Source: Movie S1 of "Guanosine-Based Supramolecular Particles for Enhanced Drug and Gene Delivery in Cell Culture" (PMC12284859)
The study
The authors make colloidal particles ("supramolecular hacky sacks", SHS) by self-assembly of guanosine derivatives, load them with dyes, the anticancer drug doxorubicin (DOX) or plasmid DNA, add them to cultured human cells, and test how cells interact with the particles and what happens to the cargo.

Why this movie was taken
It is live-cell confocal imaging of human SH-SY5Y neuroblastoma cells with particles made from derivative 1 and carrying DOX (DOX@SHS1, labelled "SHS with DOX"). Grey is a transmitted-light-type view of cells and particles. Red is fluorescence excited at 561 nm (long-pass 575 nm for DOX@SHS1); both DOX and the particle material fluoresce there. No nuclear stain is mentioned for this movie; a companion movie has stained nuclei. Single panel; the first frame prints 1.00 min and a 20 µm scale bar. The last frame is an enlarged view with no visible clock or bar, so the frame interval and end time are unknown. The text does not say what the small non-red round objects are.

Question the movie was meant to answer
How do the cells and the DOX-loaded particles behave relative to each other over time, and where is the red signal found?

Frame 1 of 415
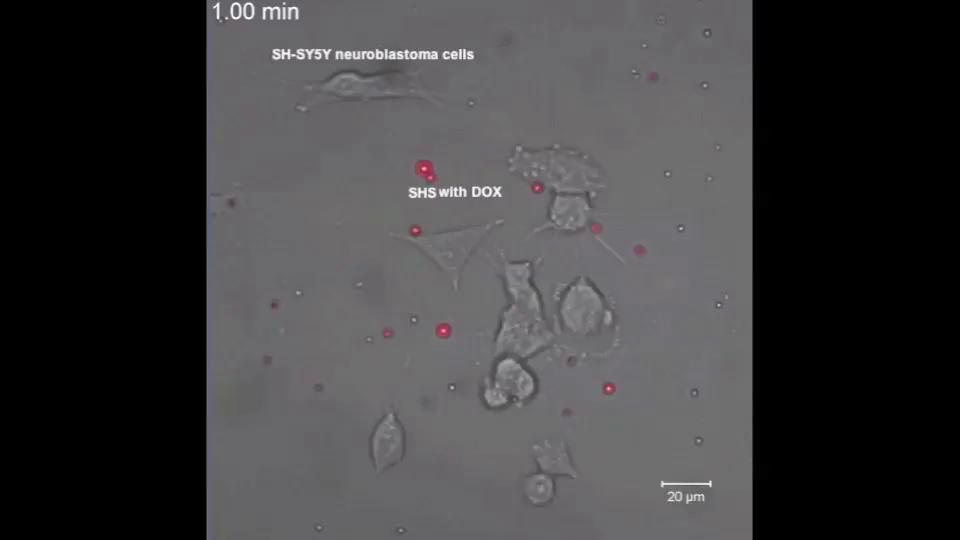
SH-SY5Y cells are adherent human neuroblastoma cells that grip the dish through actin-rich protrusions and extend short, neurite-like processes. They share the medium with DOX@SHS1, guanosine-based particles a few micrometres across, carrying doxorubicin. Free doxorubicin, known from other work, crosses membranes, accumulates in nuclei, intercalates into DNA and blocks topoisomerase II. A particle this large would have to release its drug outside the cell, stick to the surface, or be engulfed by a process such as macropinocytosis or phagocytosis. The movie asks which of these contacts happen and where the fluorescence ends up. Because particle material and doxorubicin share the channel, signal alone cannot prove drug release.

At 1 min the cells are sparse and mostly attached: one is stretched along its long axis, one is triangular with drawn-out corners, and others cluster together. A few are rounded, perhaps dividing, weakly attached or stressed. Fluorescence is concentrated in discrete particles, with no obvious diffuse or nuclear signal in the cells. Most particles lie in open medium, the dimmer ones probably out of focus. A few sit beside the triangular cell and the upper pair, but closeness in one plane does not show binding or uptake. The small non-fluorescent spheres remain unidentified.

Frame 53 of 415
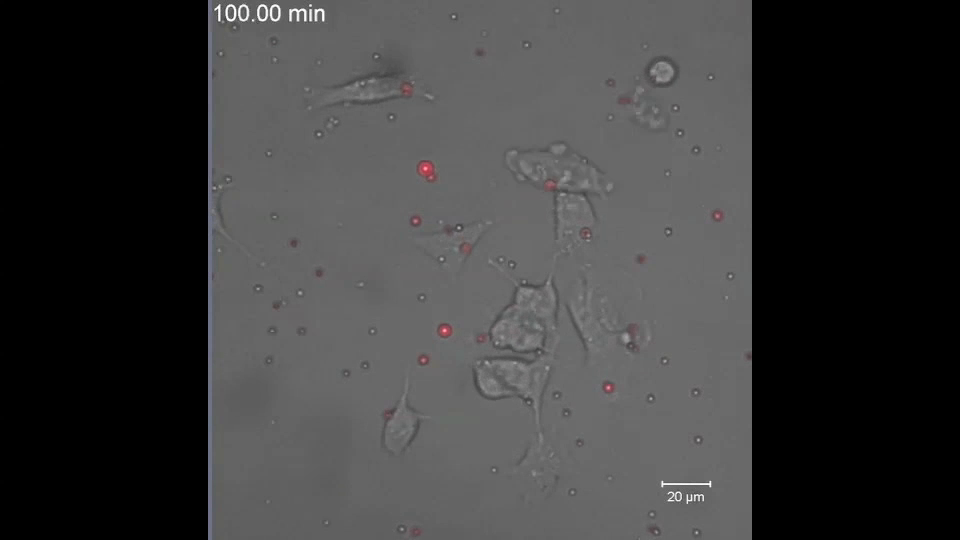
The cells are now catching particles and drawing them in. A DOX@SHS1 particle sits at one tip of the triangular cell at 25 min, travels about 16 µm to lie over the body by 63 min, and remains there at 100 min. A non-fluorescent sphere follows it down the same protrusion, so the transport does not seem specific to brightly fluorescent particles. Inward travel fits adhesion followed by actin retrograde flow or membrane retraction, possibly then engulfment. The stretched cell and both cells of the upper pair also now carry particles within their outlines, but one plane cannot separate surface attachment from uptake.

Capture is not automatic: the particle first seen by the triangular cell's other corner stayed outside as that corner withdrew. Another, beside the flattening cell on the right, moved about 12 µm inward between about 48 and 65 min, after a thin lamella reached it. It then crept back almost to its starting place by 100 min, with a faint ruffle of the cell still just beyond it, so it was probably carried back rather than let go. Distant large particles barely moved, arguing against simple drift.

The clustered rounded cell spread by 44 min and extended a process, so it was not permanently detached. Fluorescence remains in particles, without obvious nuclear signal.

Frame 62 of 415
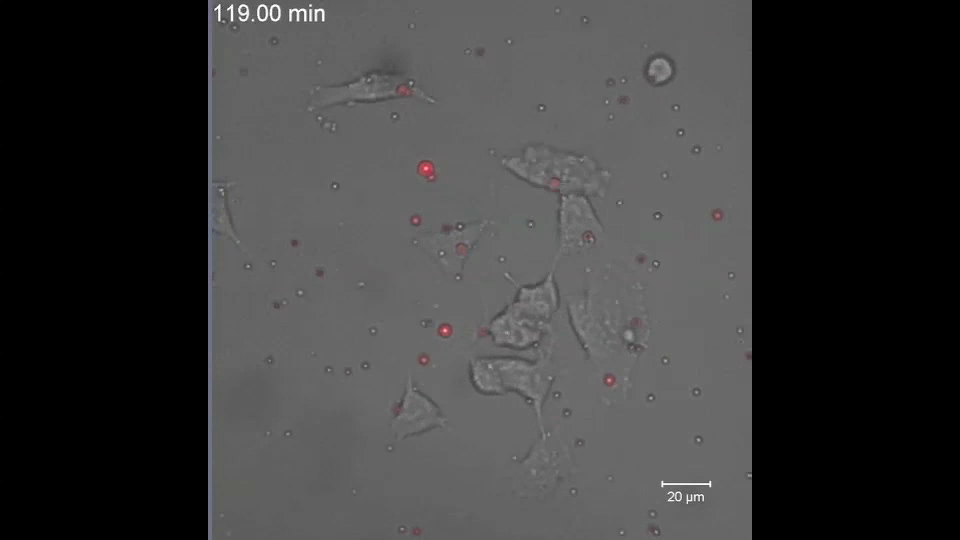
The cells keep remodelling their edges, and particles already in contact move with that activity. The flattening cell on the right remains a broad, thin sheet, probably an actin-driven lamella, with small ruffles just beyond the large DOX@SHS1 particle at its margin. From about 104 to 119 min that particle moves about 3 µm inward while large particles in open medium stay put. Its outward creep has therefore reversed, which fits renewed pulling by the cell, but not yet uptake. The lower-left cell changes from a teardrop to a broad, several-cornered shape by about 110 min and moves a few micrometres with its particle still at its edge, which suggests adhesion.

A loose, lumpy body, possibly a detached or dying cell, drifts past the rounded cell and out of the field between 100 and 104 min. It was absent a few minutes earlier and the particles it passed stayed in place, so this was a passing visitor, not a cell letting go of the dish. The upper cell's rounded bulges have flattened into a ruffled surface. Particles within cell outlines persist, and no nuclear fluorescence is evident.

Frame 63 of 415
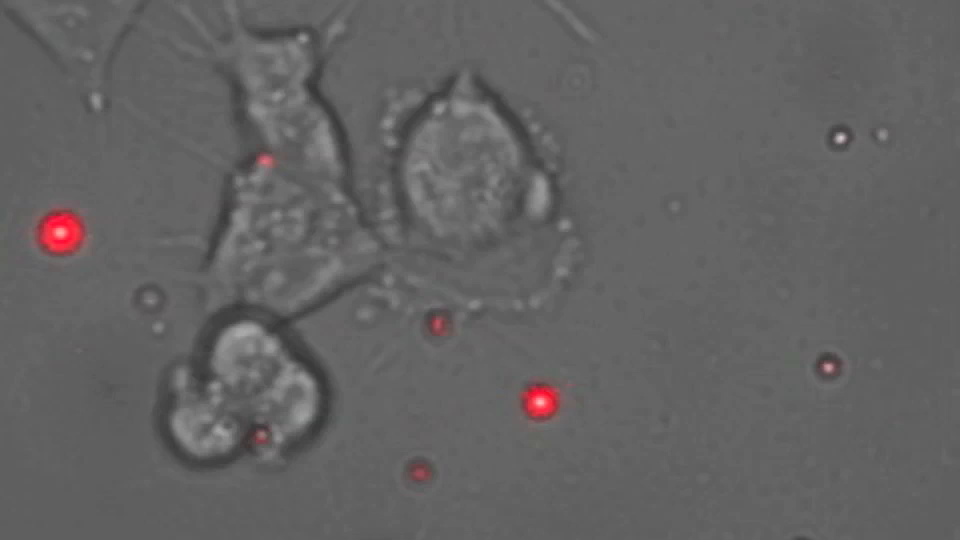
This is a cut to an enlarged view, so the sudden difference is not a cell response. It replays the same field from near the start: the cluster, the right-hand cell's beaded skirt and the large DOX@SHS1 particles match the first few minutes of the wide view, about threefold enlarged.

The closer view shows how cells can meet particles. The right-hand cell has a thick, domed body inside a thin skirt with a beaded rim, probably a lamella with small ruffles, blebs or adhesions at its edge. A small particle sits just beyond that margin. Fine fibres, probably filopodia or retraction fibres, reach out from the neighbouring cells. One particle lies where two cell bodies meet, the broad-based middle cell of the cluster and the cell above it. Another sits in a cleft of the rounded, lobed group below; both could be wedged on the surface rather than engulfed. Fluorescence remains in particles, with no visible spread into cytoplasm or nuclei.

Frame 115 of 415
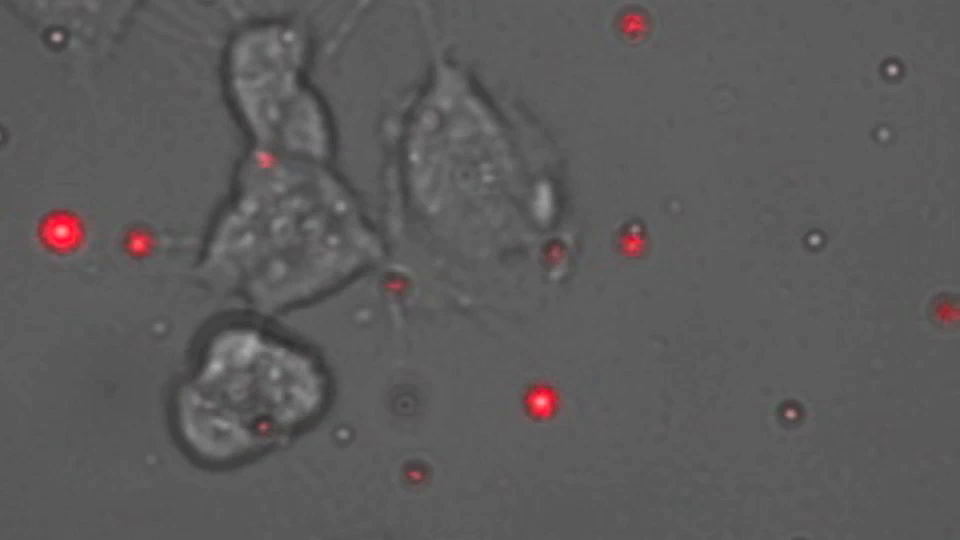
The right-hand cell is remodelling its lamella and drawing a DOX@SHS1 particle inward. The particle that lay just outside the beaded rim moves steadily, about 8 µm in all, to the junction with the cluster's middle cell, while both large particles stay put. As it travels, the domed body flattens and the lower skirt thins, leaving fine lines that are probably retraction fibres. Adhesion followed by actin retrograde flow or edge withdrawal fits this directed motion.

Other particles arrive from the medium. One comes into focus beyond the right-hand cell and stops, probably by settling, and another then appears at that cell's outer margin and stays. A late arrival ends beside fine fibres of the middle cell, so filopodial capture is possible.

The rounded group becomes more compact, and its cleft particle now lies within the outline, either covered or engulfed. Fluorescence remains punctate.

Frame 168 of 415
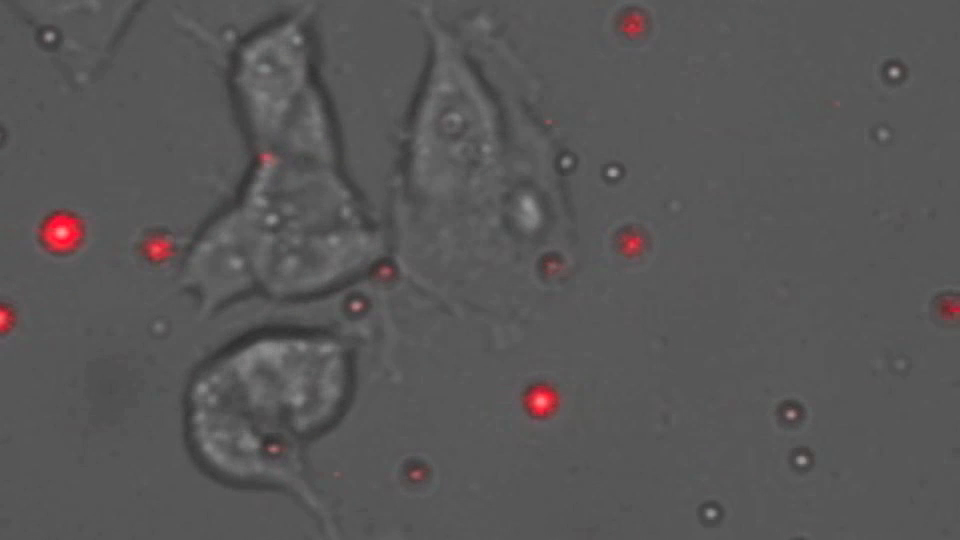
The cluster's broad-based middle cell, not the triangular cell of the wide view, now seems to be reeling in a DOX@SHS1 particle at a distance. A fine fibre, probably a filopodium, joined the particle to the cell at the start. The particle moves roughly 4 µm toward the cell, mostly in the first half of the interval, then slows. Its large neighbour stays put, so actin-driven pulling fits better than drift. The cell also advances a thin, pointed lobe toward it, closing the gap, but the particle remains outside.

The rounded group spreads into one smoother outline and sends out a tapering process, the same recovery seen in the wide view. Its particle shifts with it, suggesting firm attachment or uptake. Another particle appears at its upper edge, then moves into the gap between cells. It briefly meets the particle held at the junction and wavers there, so its own binding looks loose.

The right-hand cell keeps flattening until a probable nucleolus shows; its marginal particle now lies within the lamella's outline. Nuclei show no visible fluorescence.

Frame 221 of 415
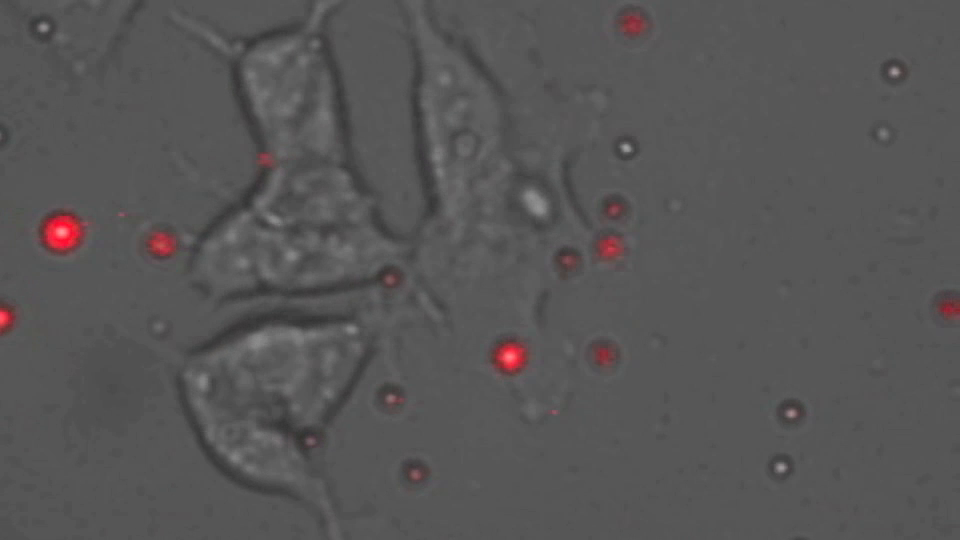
The right-hand cell is now reaching out with its lamella, touching DOX@SHS1 particles and pulling them in. A faint ruffled margin advances from its lower side until it meets the large particle, which first stays nearly still. The particle then moves about 6 µm toward the cell body, while the large particle on the far side of the cluster does not move. This reach, contact and delayed pull fits adhesion coupled to actin retrograde flow, and it is the start of the inward shift noted in the wide view. A smaller particle on the outer side follows the same order, a ruffle reaching it well before it moves inward. Neither is shown to be engulfed.

Other contacts are weaker. The particle in the gap briefly touches the underside of the middle cell, then leaves, while the one at the junction stays. The middle cell's side particle edges closer and slips back.

The lower group spreads and becomes angular; its particle travels with it but now sits at the margin, favouring surface attachment over the uptake considered earlier. Fluorescence stays punctate.

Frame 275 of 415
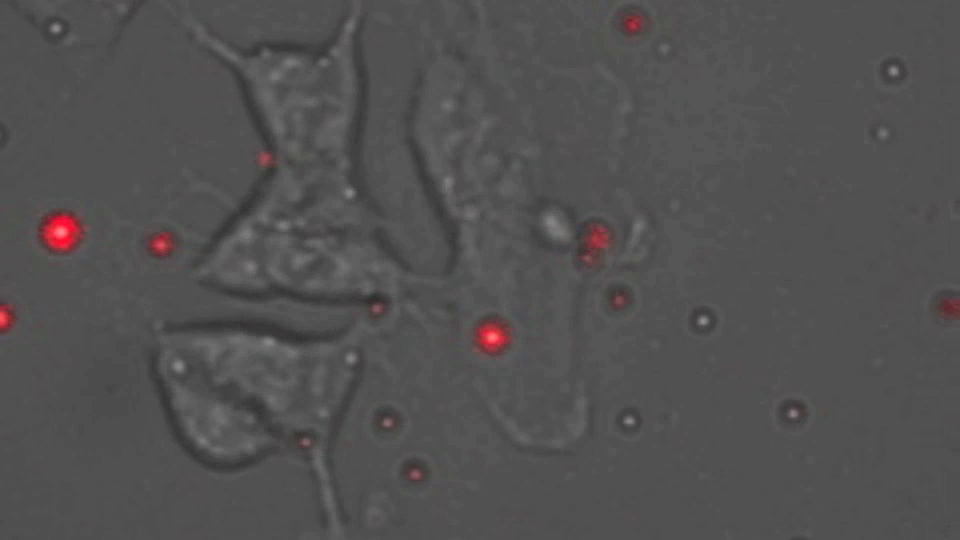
The right-hand cell now puts more of itself into its lamella, which advances past the DOX@SHS1 particles and gathers them. Its lower margin spreads in stages, folds into a ruffle, then settles into a broad rounded front, while the thick part of the cell withdraws from its upper neck. The large particle moves inward early, then sideways toward the cluster, and finally stalls well inside the lamella's outline. Reach, pull and stop fits cortical actin flow carrying a surface-bound particle into a slower zone, though it could also be under the sheet or engulfed.

Two smaller particles on the outer side converge until they touch, as a ruffle forms just beyond them and a refractile body, possibly a large vacuole, approaches. Shared membrane flow could cluster them; uptake is not shown. By contrast, a dim particle near the lower margin drifts away, so proximity alone did not hold it.

The particle at the middle cell's lower corner shifts with that margin, suggesting firm attachment. It is probably the one the right-hand cell drew in from its rim at the start, so a particle pulled by one cell appears to have passed to its neighbour. Fluorescence remains punctate.

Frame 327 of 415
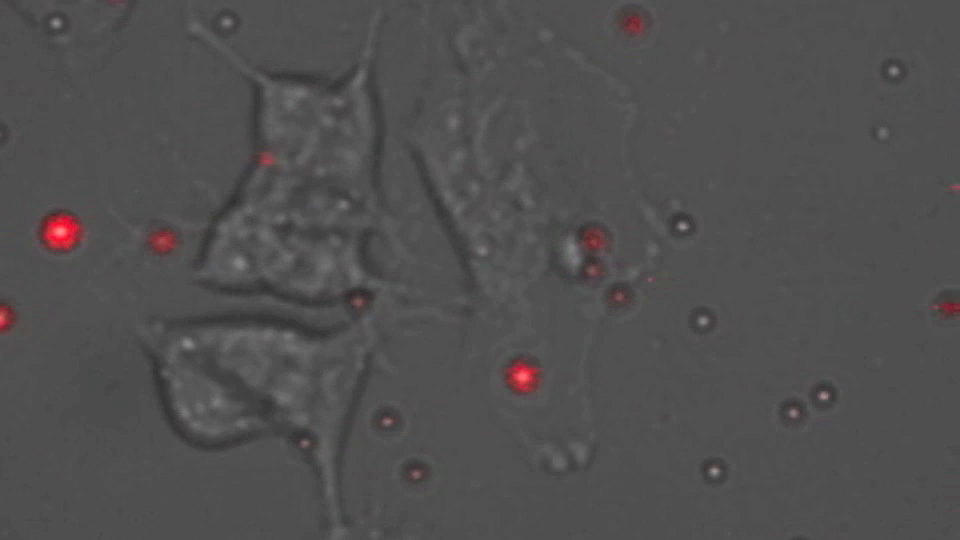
The right-hand cell is redistributing its body along its spreading axis, and the large DOX@SHS1 particle beneath, on or inside its lamella now travels outward. Its stall was only temporary: it moves about 6 µm toward the lower margin, against the earlier inward pull. The cell's inner edge lengthens the same way, and the margin narrows to a tip with small blebs or ruffles. The particle probably rides with forward-moving cell material rather than retrograde actin flow, although this does not establish uptake.

The cluster's middle cell withdraws its lower corner, thinning its broad link to the right-hand cell into fine strands, probably tethers or retraction fibres. The particle at the corner moves back with it, strengthening the case for attachment. By contrast, the particle in the notch where the middle cell meets the cell above holds its place within about 0.5 µm while the outlines around it change. It may be anchored to the dish or pinned at that contact, and it gives no sign of transport into either cell.

The two touching particles separate slightly, so they had not fused. Fluorescence remains punctate, with no visible nuclear signal.

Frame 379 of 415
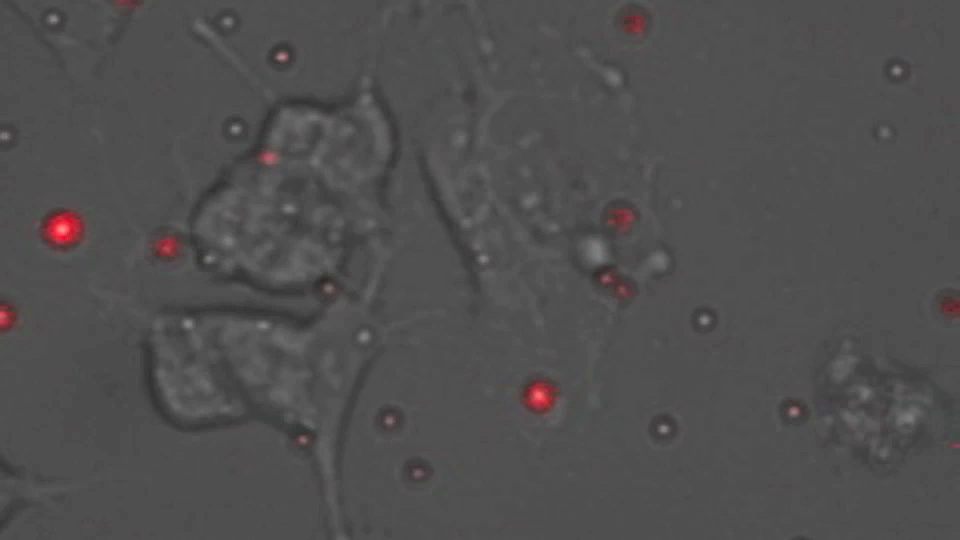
The cells are now pulling back, which shows which particles are held. The right-hand cell's lower margin, with its small blebs, retracts until it reaches the large DOX@SHS1 particle. The particle keeps creeping outward in the first half, then stalls near this edge. Because particle and margin move in opposite directions, my earlier idea that it rides with advancing cell material is weakened.

The cluster's middle cell rounds up, probably by actomyosin contraction, while the cell above it keeps a thin retraction fibre at its corner. The middle cell's lower-corner particle again follows the margin, supporting firm attachment.

On the right-hand cell's outer side, the upper particle moves outward while the middle one joins the outermost, so these contacts rearrange. A refractile body nearby rounds up and others appear, perhaps blebs or vacuoles.

Non-fluorescent spheres also lodge at two cell edges, so retention may not be specific to DOX@SHS1; another only briefly touches the large particle. A lumpy body, possibly a detached or dying cell, drifts in late; it is the passing body already seen at 100 to 104 min in the wide view. Fluorescence remains punctate, without visible nuclear signal.

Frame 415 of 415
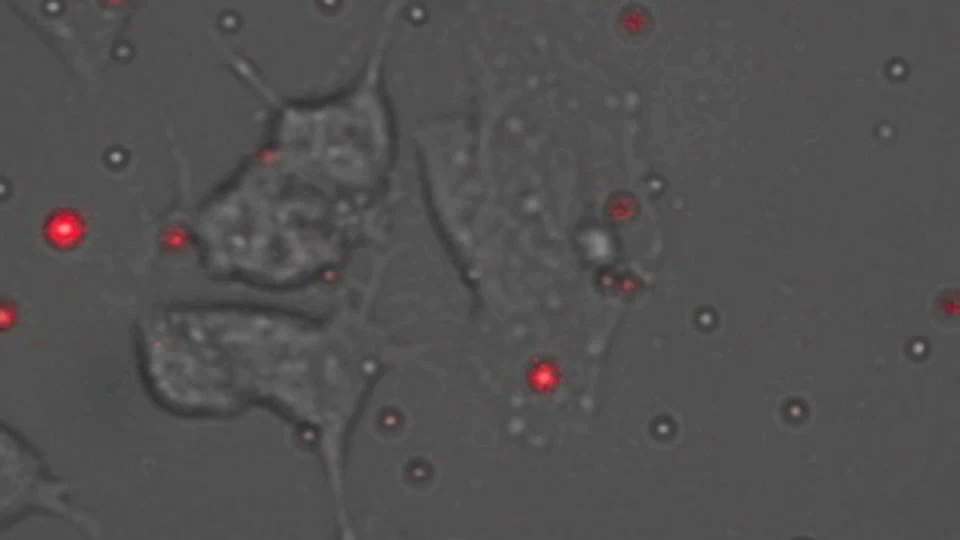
The right-hand cell is pulling the large DOX@SHS1 particle inward again. The particle reverses its outward travel and moves about 3 µm toward the cell body, mostly before a ruffle re-forms beyond it. That fits renewed retrograde actin flow or edge tension, so its position still follows the cell's movements without proving uptake. This is the inward shift seen at the end of the wide view. The ruffle then gives way to small round bodies, probably blebs or vacuoles.

The cluster's middle cell draws out a corner toward its side particle, which creeps closer until the two nearly touch. Its lower-corner particle again follows the margin.

One non-fluorescent sphere shifts along with the lower group's corner, so adhesion still looks nonspecific. The sphere at the middle cell's edge can no longer be picked out once that corner rounds over it; it may be covered, engulfed or lost. The lumpy body drifts out, leaving its neighbouring particle behind.

The lower group's marginal particle is now faint, the end of a gradual fading that particles in open medium share, so bleaching or slow loss of dye explains it without any cell-driven release. Elsewhere fluorescence ends in particles, without visible nuclear signal; the movie supports capture and transport, but not proven engulfment or drug delivery.

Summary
SH-SY5Y cells grip the dish, extend lamellae and fine processes, then withdraw them, and DOX@SHS1 particles that touch these edges are often moved too. At 1 min the cells are sparse and most particles lie in open medium. Between 25 and 63 min a particle passes from the triangular cell's tip onto its body, about 16 µm, followed by a non-fluorescent sphere. From about 104 to 119 min a large particle at the right-hand cell's margin moves about 3 µm inward.

From frame 63 an enlarged, clockless view replays the same field from the first minutes to about 119 min, so these are not new events. The right-hand cell flattens and sends out ruffles that contact several particles. Its large particle stays still until contact, then moves inward (by frame 221), stalls (275), moves outward (327–379) and finally returns inward (415). Another particle drawn in by this cell probably ends attached to the middle cell of the cluster. Large particles away from cell edges barely move, which argues against drift. Actin retrograde flow and edge retraction probably drive this transport. The rounded group spreads and sends out a process. Fluorescence stays punctate throughout and fades gradually, on and off cells.

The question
The movie answers the question partly. It clearly shows cells reaching, contacting and displacing particles (frames 1–62 and 168–415). Contact is selective in outcome: some particles follow a cell margin (275–415), while others are left behind or drift off (53, 221, 275). The red signal is found in discrete particles, in medium, at margins and within cell outlines, with no visible diffuse cytoplasmic or nuclear signal up to frame 415.

Uptake is not shown, because a single plane cannot separate particles on, under or inside a cell. In the companion movie with stained nuclei, particles travel to a cell body and come to overlap its nucleus, which the authors present as endocytosis, but overlap in a projected view has the same limit. Drug delivery is not shown either: DOX and particle material share the channel, and weak nuclear DOX could be missed.

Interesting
1. The large particle reverses direction under the right-hand cell's lamella (frames 28–62, replayed in 200–415): about 12 µm inward between roughly 48 and 65 min, slowly back to near its start by about 104 min, then 3 µm inward. It may be surface-bound and report local changes in actin flow or tension. The reversals are clear; the mechanism is a guess. Image labelled actin and membrane in z-stacks, with and without actin or myosin inhibitors.

2. The lower group's marginal particle loses about 60% of its signal over the replay, but two stationary particles in open medium lose 65–70%, so this fading is not cell-driven. One stationary sphere was weakly fluorescent early and nearly dark later, whereas another was dark throughout. Some unidentified spheres could therefore be weakly loaded or faded particles. I am confident of the shared fading, but not of its cause or of what the spheres are. Use spectral or lifetime imaging, cell-free and unloaded-particle controls, and inert beads, since spheres are also carried and held at cell edges.

3. The rounded, lobed group spreads and extends a process despite touching a loaded particle (frames 63–327). This could be recovery after division or continued attachment, with no acute toxicity evident. The spreading is clear; its cause is not. Follow histone-labelled cells from before particle addition, alongside free-DOX controls and a death marker.

